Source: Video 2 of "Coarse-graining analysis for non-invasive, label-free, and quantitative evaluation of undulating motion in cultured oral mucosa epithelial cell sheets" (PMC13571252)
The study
The authors grow human oral mucosa keratinocytes into confluent sheets (COMECS) intended for epithelial repair, film them without labels, and test whether cell motion measured from the videos could help in assessing sheets without damaging them.

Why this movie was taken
It compares two manufacturing protocols, with motion vectors computed by optical flow drawn over the images. Left, standard COMECS (confluent cells switched to EpiLife medium with 10% fetal bovine serum); right, sub-standard COMECS (switched to serum-free EpiLife with 1.2 mM calcium). There is no fluorescent marker; the grey image is transmitted light through a 4x objective. Blue marks are velocity vectors calculated between consecutive images, not a stain. Sheets for this comparison were from passage 2 cells, imaged within 48 to 96 h of starting sheet production. Images were taken every 8 min for 4 h (31 images); no clock is printed, and how movie frames map onto these images is not stated. Scale bar appears to read 400 µm.

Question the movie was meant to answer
How do cells move within each sheet, and does the speed or local direction of movement differ between the two protocols?

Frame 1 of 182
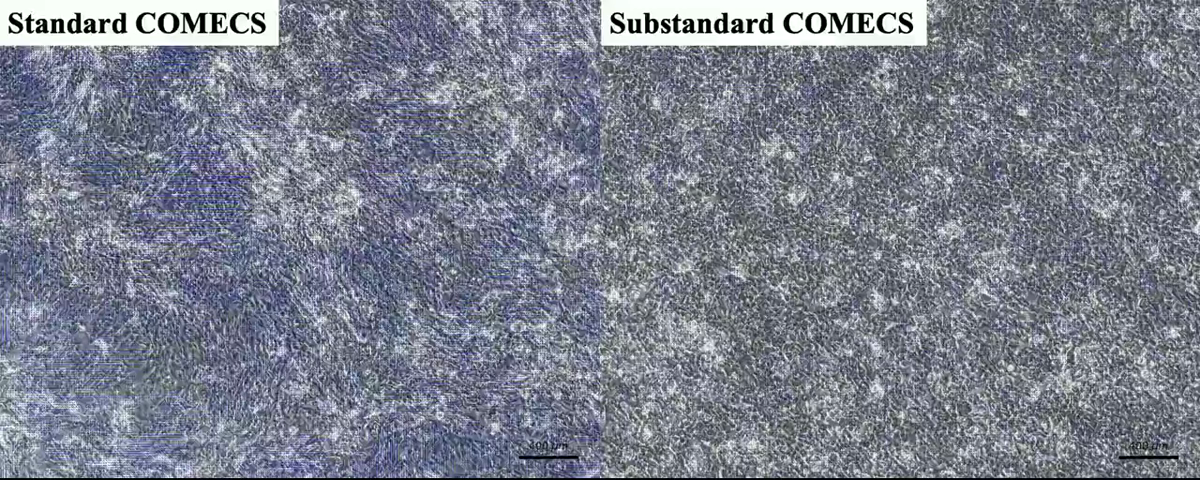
Oral mucosa keratinocytes form both sheets: epithelial cells that crawl by actin-driven protrusion and integrin traction while cadherin junctions and desmosomes tie them to their neighbours. In other confluent keratinocyte cultures, these links transmit pulling forces, so cells move as streams or swirls, and crowding or stronger adhesion can jam them. The two media should shift that balance. Serum brings growth factors, lipids and matrix proteins that generally promote motility, while 1.2 mM calcium without serum strengthens junctions and promotes differentiation and stratification. The experiment asks whether the resulting difference in motion can report sheet quality without labels.

Both sheets are already confluent, with no open gap to migrate into, so any movement must be rearrangement within the layer. The standard sheet's cells look elongated and locally aligned in sweeping bands, and its motion vectors are dense in broad patches and sparse between them, suggesting groups of neighbours moving together. The substandard cells look more compact and cobblestone-like, with few visible vectors, consistent with a slower or jammed layer. Scattered bright clusters in both are probably rounded, piled-up or shed cells. One frame cannot show whether these differences persist, and vectors can also pick up focus or stage drift.

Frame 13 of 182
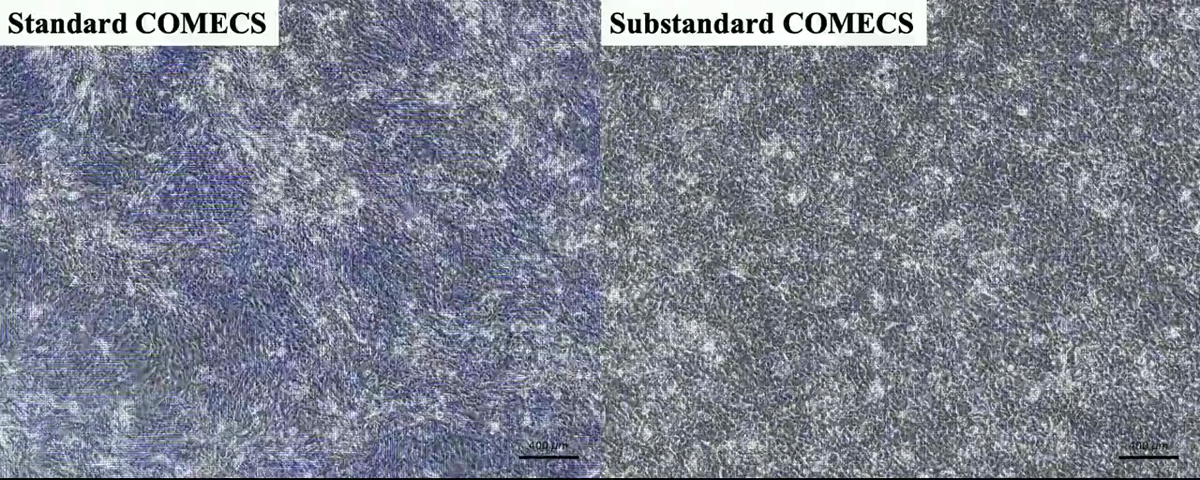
The standard sheet keeps moving in the same neighbourhoods, and its cells are speeding up. The vectors are redrawn once but stay dense in many of the same patches, including one left of centre where neighbouring vectors run nearly parallel, and they become somewhat denser across the middle. Flow measured in the unlabelled recording of this field agrees: after removing the shift common to the whole field, typical speed rises from about 34 to 39 µm/h, although the first image is soft enough to bias the lower value. Neighbours sharing a direction suggests that junctions pass traction from cell to cell, and stage drift alone, which would shift the whole field alike, cannot explain the patchiness.

The substandard cells hold their cobblestone packing and bright clusters in place, with vectors still sparse, which supports caged movement but does not show its cause. This interval spans one 8 min step, over which a standard cell moves only about 5 µm, well under its own diameter, so little visible rearrangement is expected. The pace is nonetheless brisk: serum-stimulated human keratinocyte sheets of another line averaged 37 µm/h at their peak (PMC6131553).

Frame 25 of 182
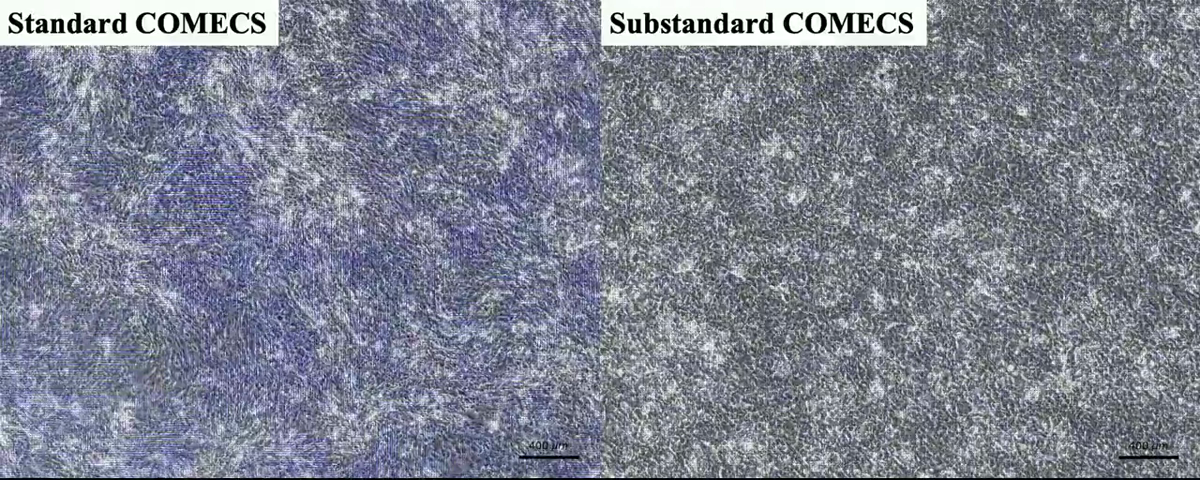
The standard sheet's cells keep moving as local collectives, and the most coherent group has held together since the last note. In the patch left of centre, vectors stay nearly parallel across roughly 0.7 mm, which is probably dozens of cell widths. Such a range suggests that junctional coupling aligns many neighbours' crawling, since independent cells would lose a common direction within a few diameters. Flow in the unlabelled recording shows this group heading away from the other panel, while the cells just below it head toward the lower edge. Vectors thicken in that lower group through the interval, and its measured speed climbs from about 60 to nearly 80 µm/h, so motion there has risen rather than merely become detectable.

Over the two 8 min steps the cells move only about 15 µm, roughly one cell width, so the bands look little changed even though the layer is flowing. The substandard sheet shows no clear change: its cobblestone packing and clusters stay put, as expected if its cells are caged by tight contacts, although weak traction would look the same.

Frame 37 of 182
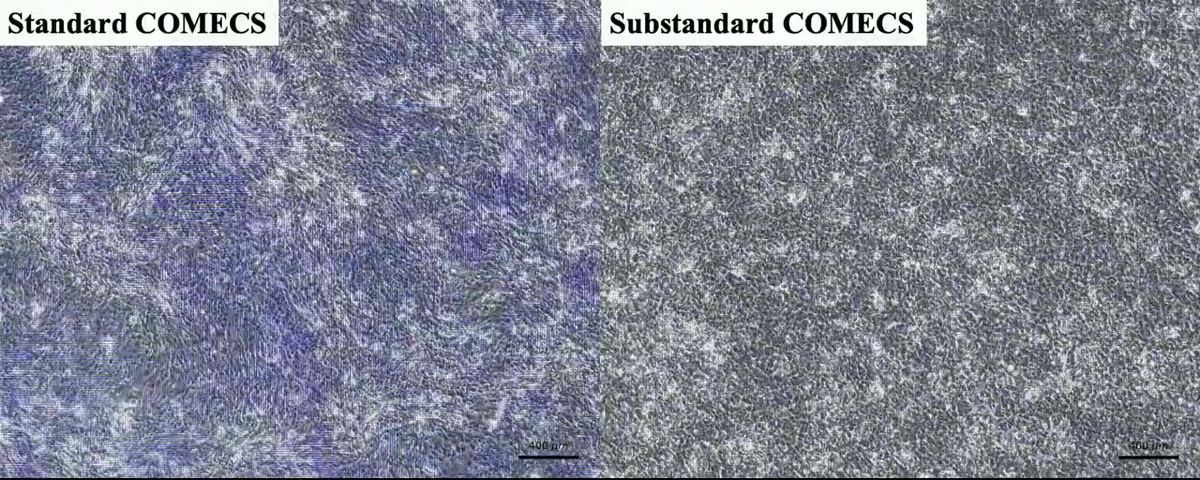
Another group of cells in the standard sheet is speeding up while the layer stays intact. Right of centre, vectors become denser in a few compact patches, and flow measured in the unlabelled recording shows cells there heading toward the lower edge at about 72 µm/h, up from about 62 µm/h one interval ago. The coherent group left of centre keeps both its speed, near 75 µm/h, and its parallel pattern. The gain right of centre is therefore an added stream rather than motion taken from another group, probably because more cells have begun to pull in a common direction through their junctions.

The vectors change in two steps, with little change between them, so each original image is held for about six movie frames and this interval covers two 8 min steps.

The substandard sheet shows no clear change: its compact cells and bright clusters keep their positions, so the contrast in motion between the sheets persists.

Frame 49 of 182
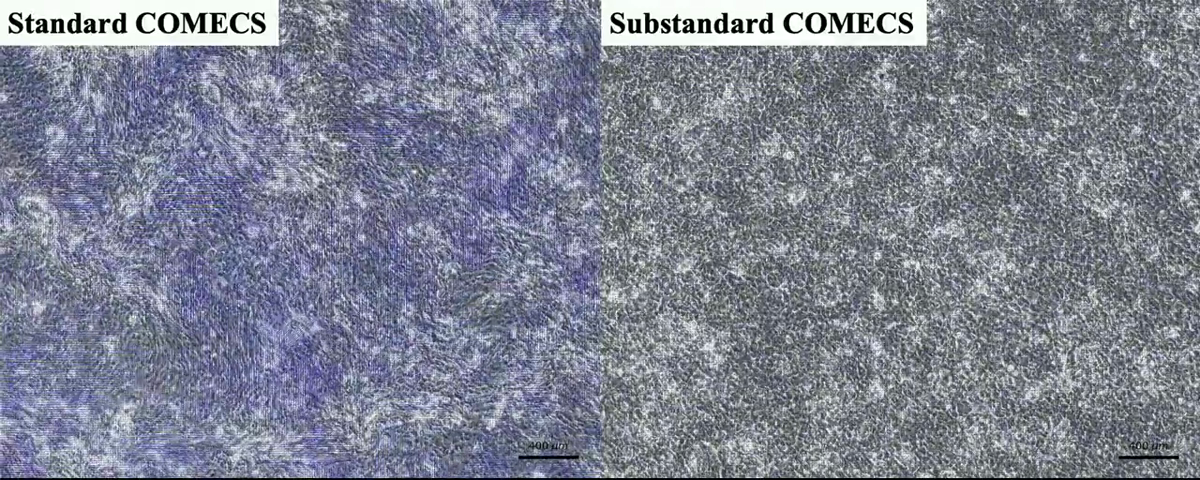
The standard sheet's fastest cells now stream toward the lower edge in a band below the coherent group, while the layer stays intact. Vectors there are dense, and flow in the unlabelled recording peaks near 110–130 µm/h, about twice the sheet's typical speed. The group right of centre also keeps its pace, near 75–78 µm/h. Its dense patch looks more diffuse in the last step, but pale, out-of-focus bodies drift over this area in the unlabelled images, so the diffuse look does not show that traction relaxed there. Speed rises across the whole field in the middle step and falls again in the last, as a brief shift of the dish would do; with that common shift removed, cell speed barely changes.

The coherent group left of centre remains, so several moving groups persist side by side, probably as separate regions of junction-coupled pulling.

The substandard sheet shows no clear change: its cobblestone packing and bright clusters hold, and vectors stay sparse.

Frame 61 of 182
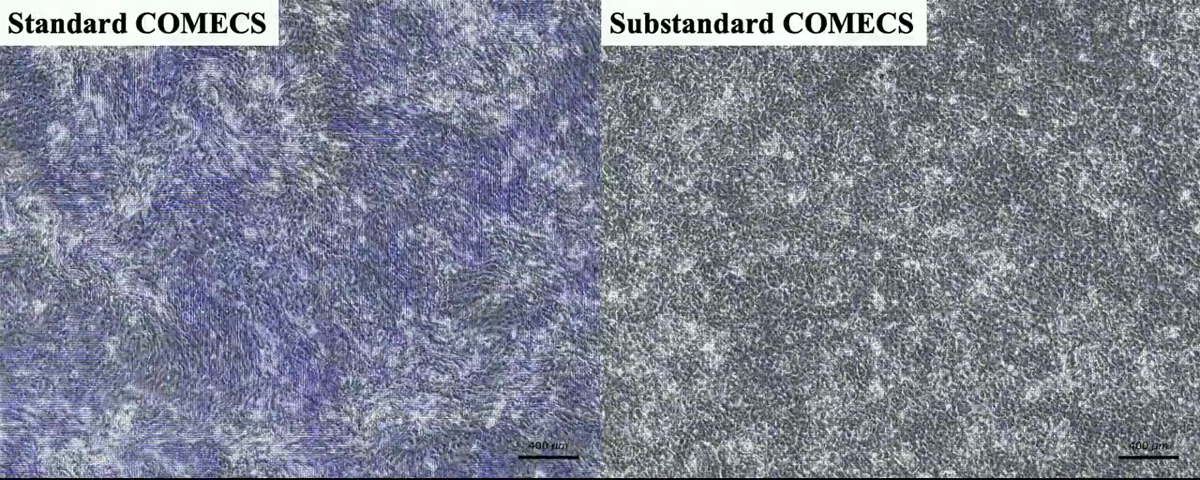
The standard sheet's keratinocytes keep moving as neighbouring groups with different headings. In the persistent group left of centre, cells move away from the other panel and increasingly toward the lower edge; just below, they move mainly toward the lower edge. The layer stays continuous between them, and flow measured in the unlabelled recording turns smoothly from one heading to the other, so this is one stream bending rather than two layers sliding past each other. Along the sheet's outer margin, cells move the opposite way, toward this stream, and the two meet along a narrow zone of almost no motion. Such opposed flows should crowd cells where they meet.

Lower in the sheet, a pale area over the fast stream disappears in the first of two steps. In the unlabelled images it is a hazy, out-of-focus body present in only one image, so the cells beneath have not flattened or changed; their vectors stay dense before and after.

The substandard sheet shows no clear change, so its compact cells still appear caged.

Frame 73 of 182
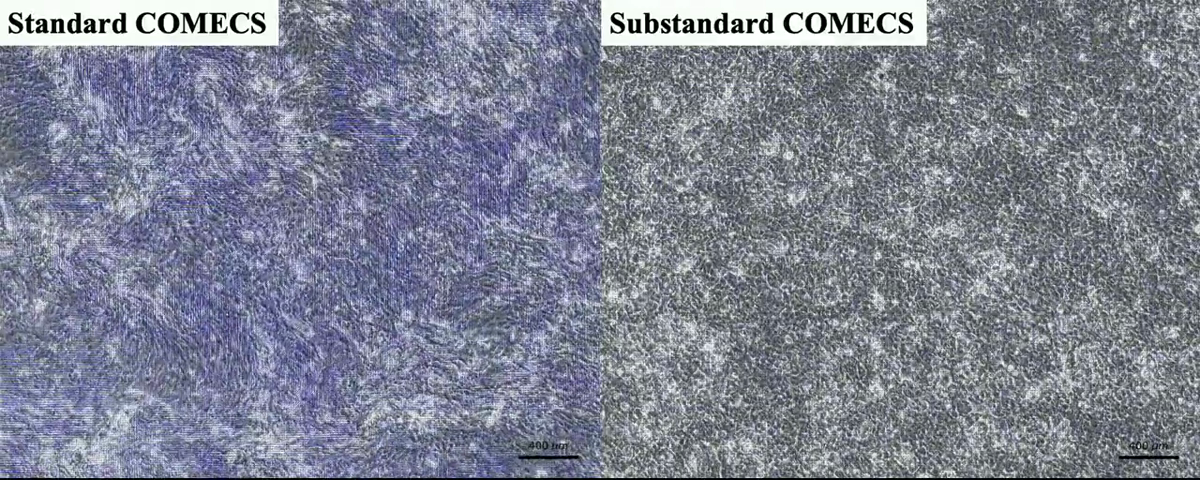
The standard sheet's coherent group left of centre is turning rather than slowing. Its strong, parallel vectors look less concentrated by the second of two steps, yet speed measured in the unlabelled recording stays near 68 µm/h. The group's average heading has swung about 40° since the start, from straight away from the other panel toward the lower edge. Oblique vectors simply stand out less in the overlay. The neighbouring cells below already head that way, so junctions may be drawing the group into their stream.

Beside it, where this group meets cells coming from the outer margin, measured flow converges and the bright band of cells has grown brighter since the start. Cells there are probably crowding and piling up, since thicker or rounder cells refract more light. Stretching is seen on the group's other side, where flow diverges and the layer has darkened.

After about 95 min, the substandard sheet's cobblestone packing and clusters still match the first image to within about 7 µm in most places, so its cells show almost no sustained displacement, though small back-and-forth movements could go unseen.

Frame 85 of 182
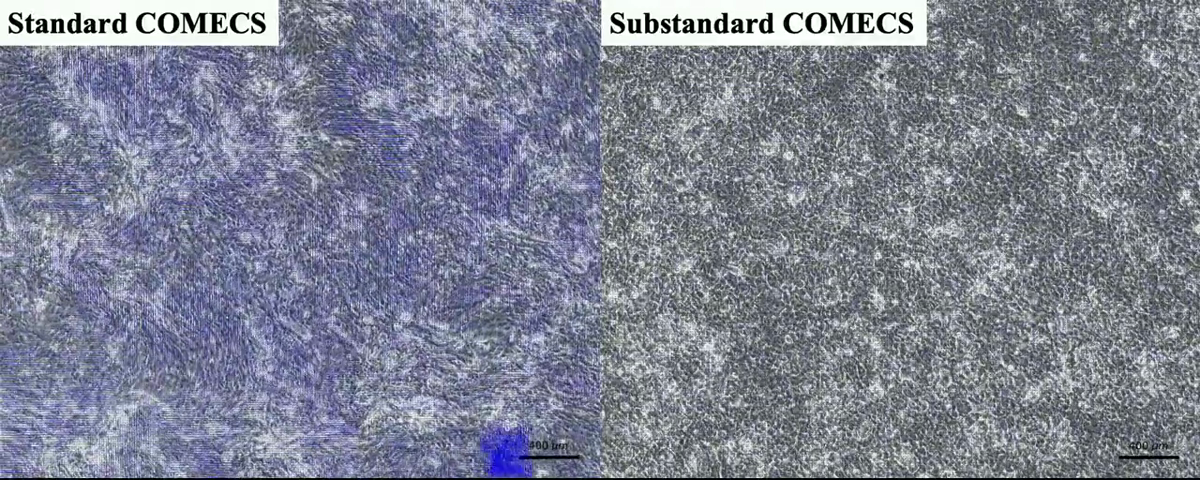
Over most of the standard sheet, keratinocytes keep streaming at a steady pace. Vectors look a little thinner left of centre, but speed measured in the unlabelled recording, corrected for the shift common to the field, stays near 46–47 µm/h, so neither jamming nor a drop in traction is indicated. The zone where opposed streams meet, toward the upper outer margin, keeps brightening, consistent with cells crowding there.

A different signal arises at the lower edge, beside the scale bar. A compact knot of very dense vectors appears in the first step, roughly 100 µm across, and expands to about 300 µm in the second. The unlabelled recording shows why: in a single image, a bright, out-of-focus body about 160 µm across lies over the cells. Each vector field compares two successive images, so this one visit disturbs two fields. Its size suggests a floating clump of shed cells or debris rather than one cell, although an air bubble is possible. The knot is therefore not crawling, contraction or detachment of the layer, but it would inflate a whole-field mean speed.

The substandard sheet shows no clear change.

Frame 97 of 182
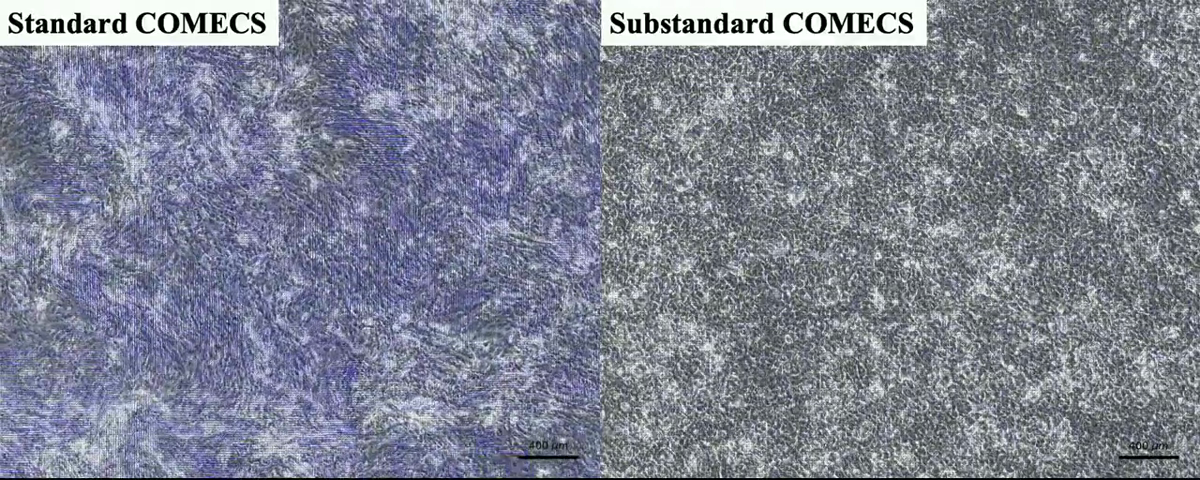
The standard sheet's keratinocytes remain a continuous, moving layer, and the knot beside the scale bar vanishes in the first of two steps, once the floating body has left. The cell texture beneath is unbroken, with no gap or puckering.

Elsewhere, moving groups persist. A small focus of dense vectors, roughly 100 µm across, appears in the first step at the border between the lower-middle group and the bright, textured area beside it, and remains in the second. Flow in the unlabelled recording confirms real motion: cells around it reach about 90 µm/h, heading mainly away from the other panel, next to much slower cells. Speed falls so steeply across this border that neighbouring cells must shear or stretch against one another, presumably straining their junctions.

Along the left-hand side, a stream heading toward the lower edge strengthens from about 68 to 77 µm/h. Since the coherent group above has been turning the same way, cells there may be joining a longer common stream.

The substandard sheet shows no clear change.

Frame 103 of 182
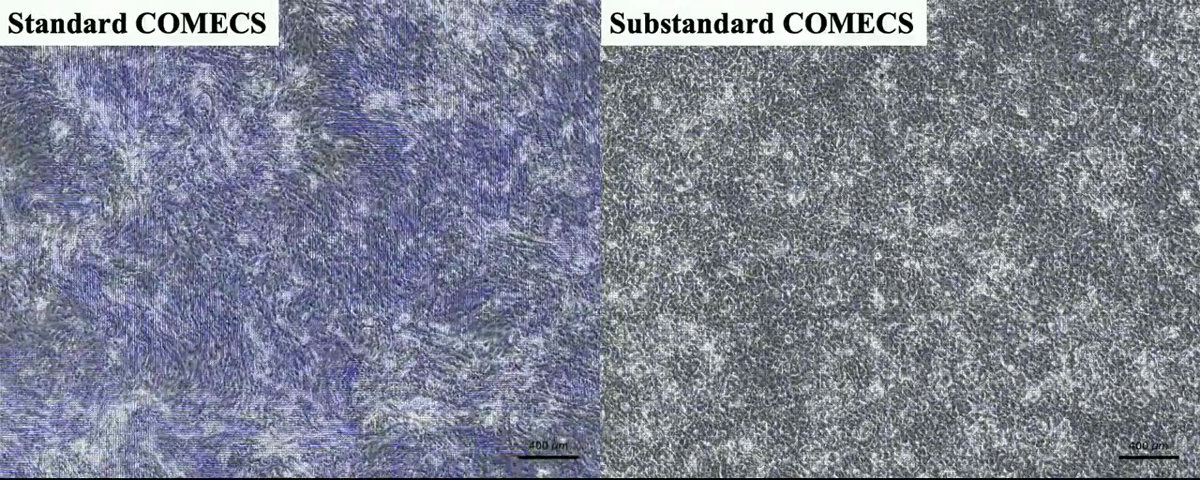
The standard sheet's keratinocytes show no new movement here, because the same image and vector field are held throughout; slight changes in density are only video encoding. The held field is still informative. In the upper part of the sheet, just right of centre, one group's nearly parallel vectors run across the sheet, and less than 1 mm to its right another's run mostly up and down. Flow measured in the unlabelled recording shows the first group heading toward the other panel and the second toward the lower edge, while the stream on the opposite side of the first moves away from it. Cells are thus fanning out from the region between them, where the layer has become darker and smoother since the start. The cells there are probably being stretched thinner as their neighbours pull away, with junctions keeping the layer intact, since no gap opens.

The substandard sheet's cobblestone packing holds and its vectors remain sparse.

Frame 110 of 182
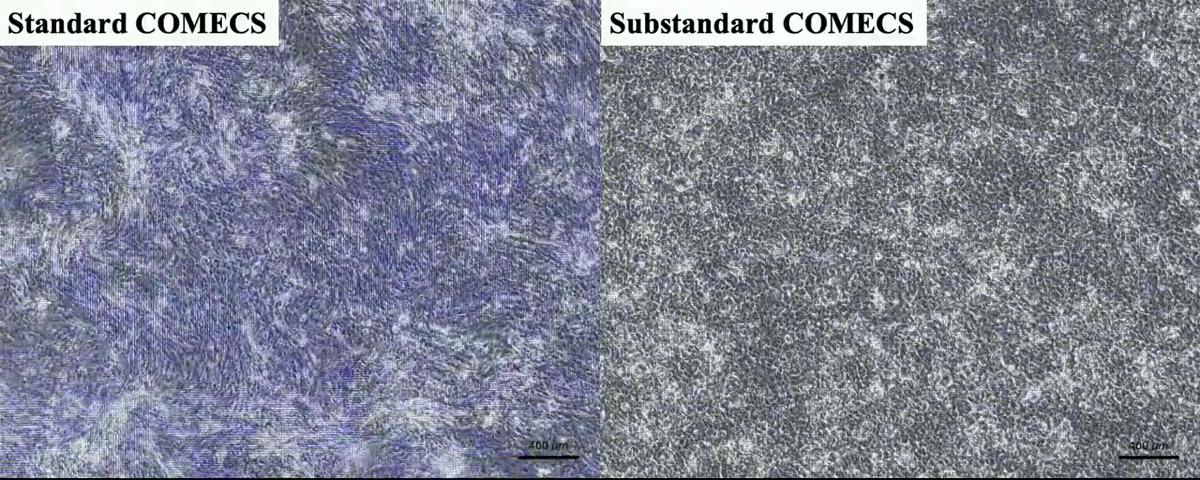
The standard sheet's keratinocytes keep their collective pattern, and the local focus of fast motion at the border of the lower-middle group persists. It remains a dense patch after both updates, with nearby cells measured at about 90 µm/h and heading away from the other panel. It has now lasted four vector fields, about 30 min, so the steep change in speed against the slower cells beside it is sustained rather than a passing twitch, and shearing or stretching along the border remains the best reading.

Two pale patches near the lower edge have another cause. In the unlabelled recording, bright, out-of-focus bodies lie there, and the cell texture beneath stays intact. They are probably floating debris or clumps of shed cells above the layer.

Right of centre, the group heading toward the lower edge keeps its pace near 70 µm/h, while the group above still heads toward the other panel. No gap opens between these groups.

The substandard sheet shows no clear change: its compact cells and clusters hold position.

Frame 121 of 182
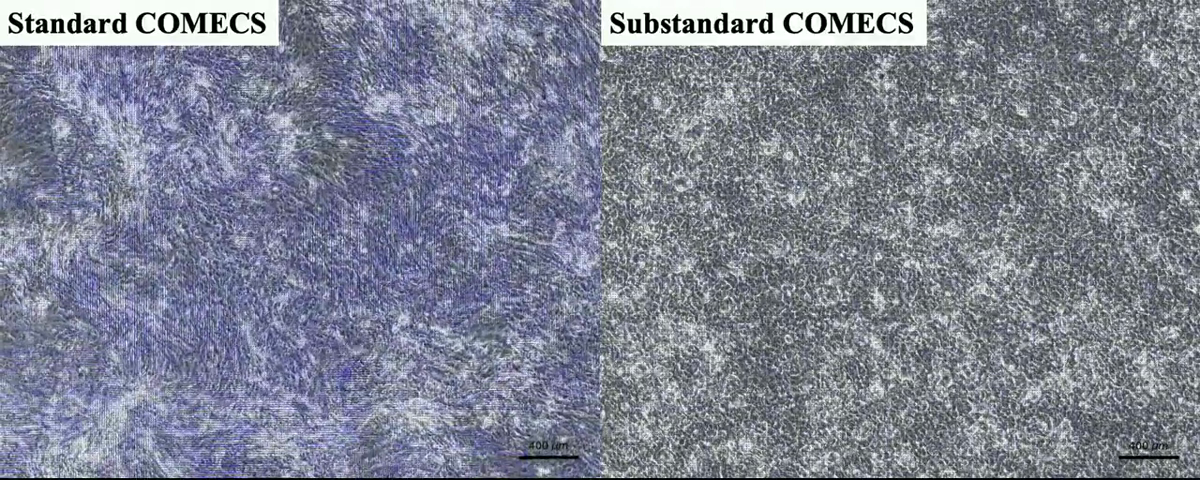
The standard sheet's keratinocytes keep their collective pattern through a single update, and the most conspicuous change is not in the cells. Near the margin facing the other panel, beside the group heading toward the lower edge, a pale patch appears. The unlabelled recording shows a hazy, out-of-focus body at this spot, and a similar one about 350 µm away in the preceding image. If they are the same body, it drifts tens of times faster than the cells crawl. It is probably debris or a clump of shed cells floating above the layer, and the fine grid over it is the vector overlay, so the cells have not piled up here.

The group heading toward the other panel continues to do so. The dense focus in the lower middle persists, with cells around it near 86 µm/h, so the sharp speed boundary there also endures.

The substandard sheet's cobblestone packing and clusters hold over about 2.6 h so far.

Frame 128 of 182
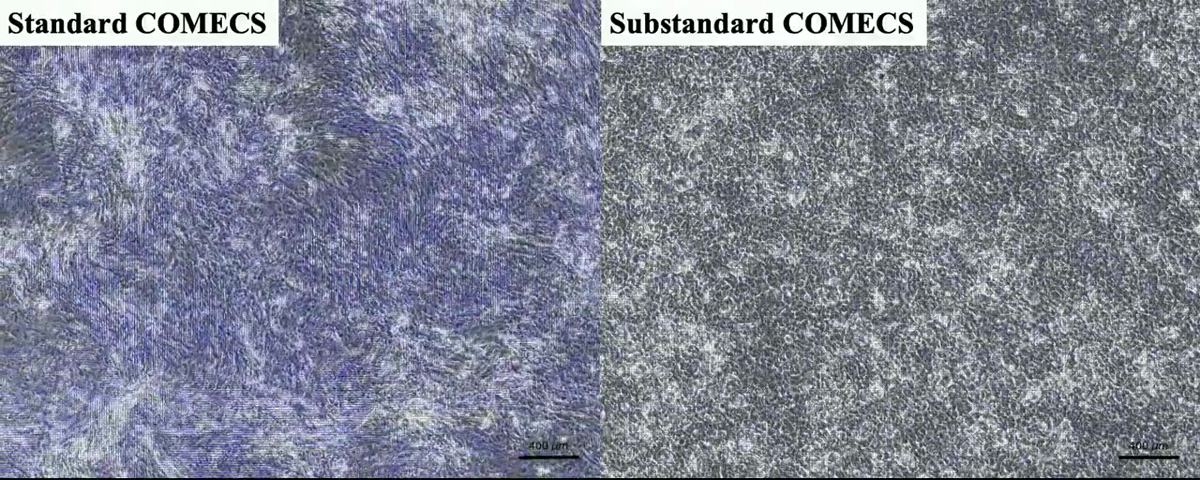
The standard sheet's keratinocytes keep streaming as coupled groups, and the pale patch near the margin facing the other panel is gone as the floating body over it moves on.

Vectors look thinner across the middle by the second update, but this is a change common to the whole field: with it removed, speed measured in the unlabelled recording stays near 42–43 µm/h, so traction has not visibly relaxed. Headings, by contrast, have shifted slowly since the start. The once-crosswise group left of centre now moves mainly toward the lower edge, at undiminished speed.

Toward the lower outer corner, that stream meets cells moving the opposite way and others arriving crosswise from the lower middle. Measured flow converges strongly there, and the cells have become brighter. As in the earlier meeting zone near the upper outer margin, crowding probably makes the layer thicker or its cells rounder, although a section through the sheet would be needed to show it.

The substandard sheet shows no clear change: its compact packing and clusters hold.

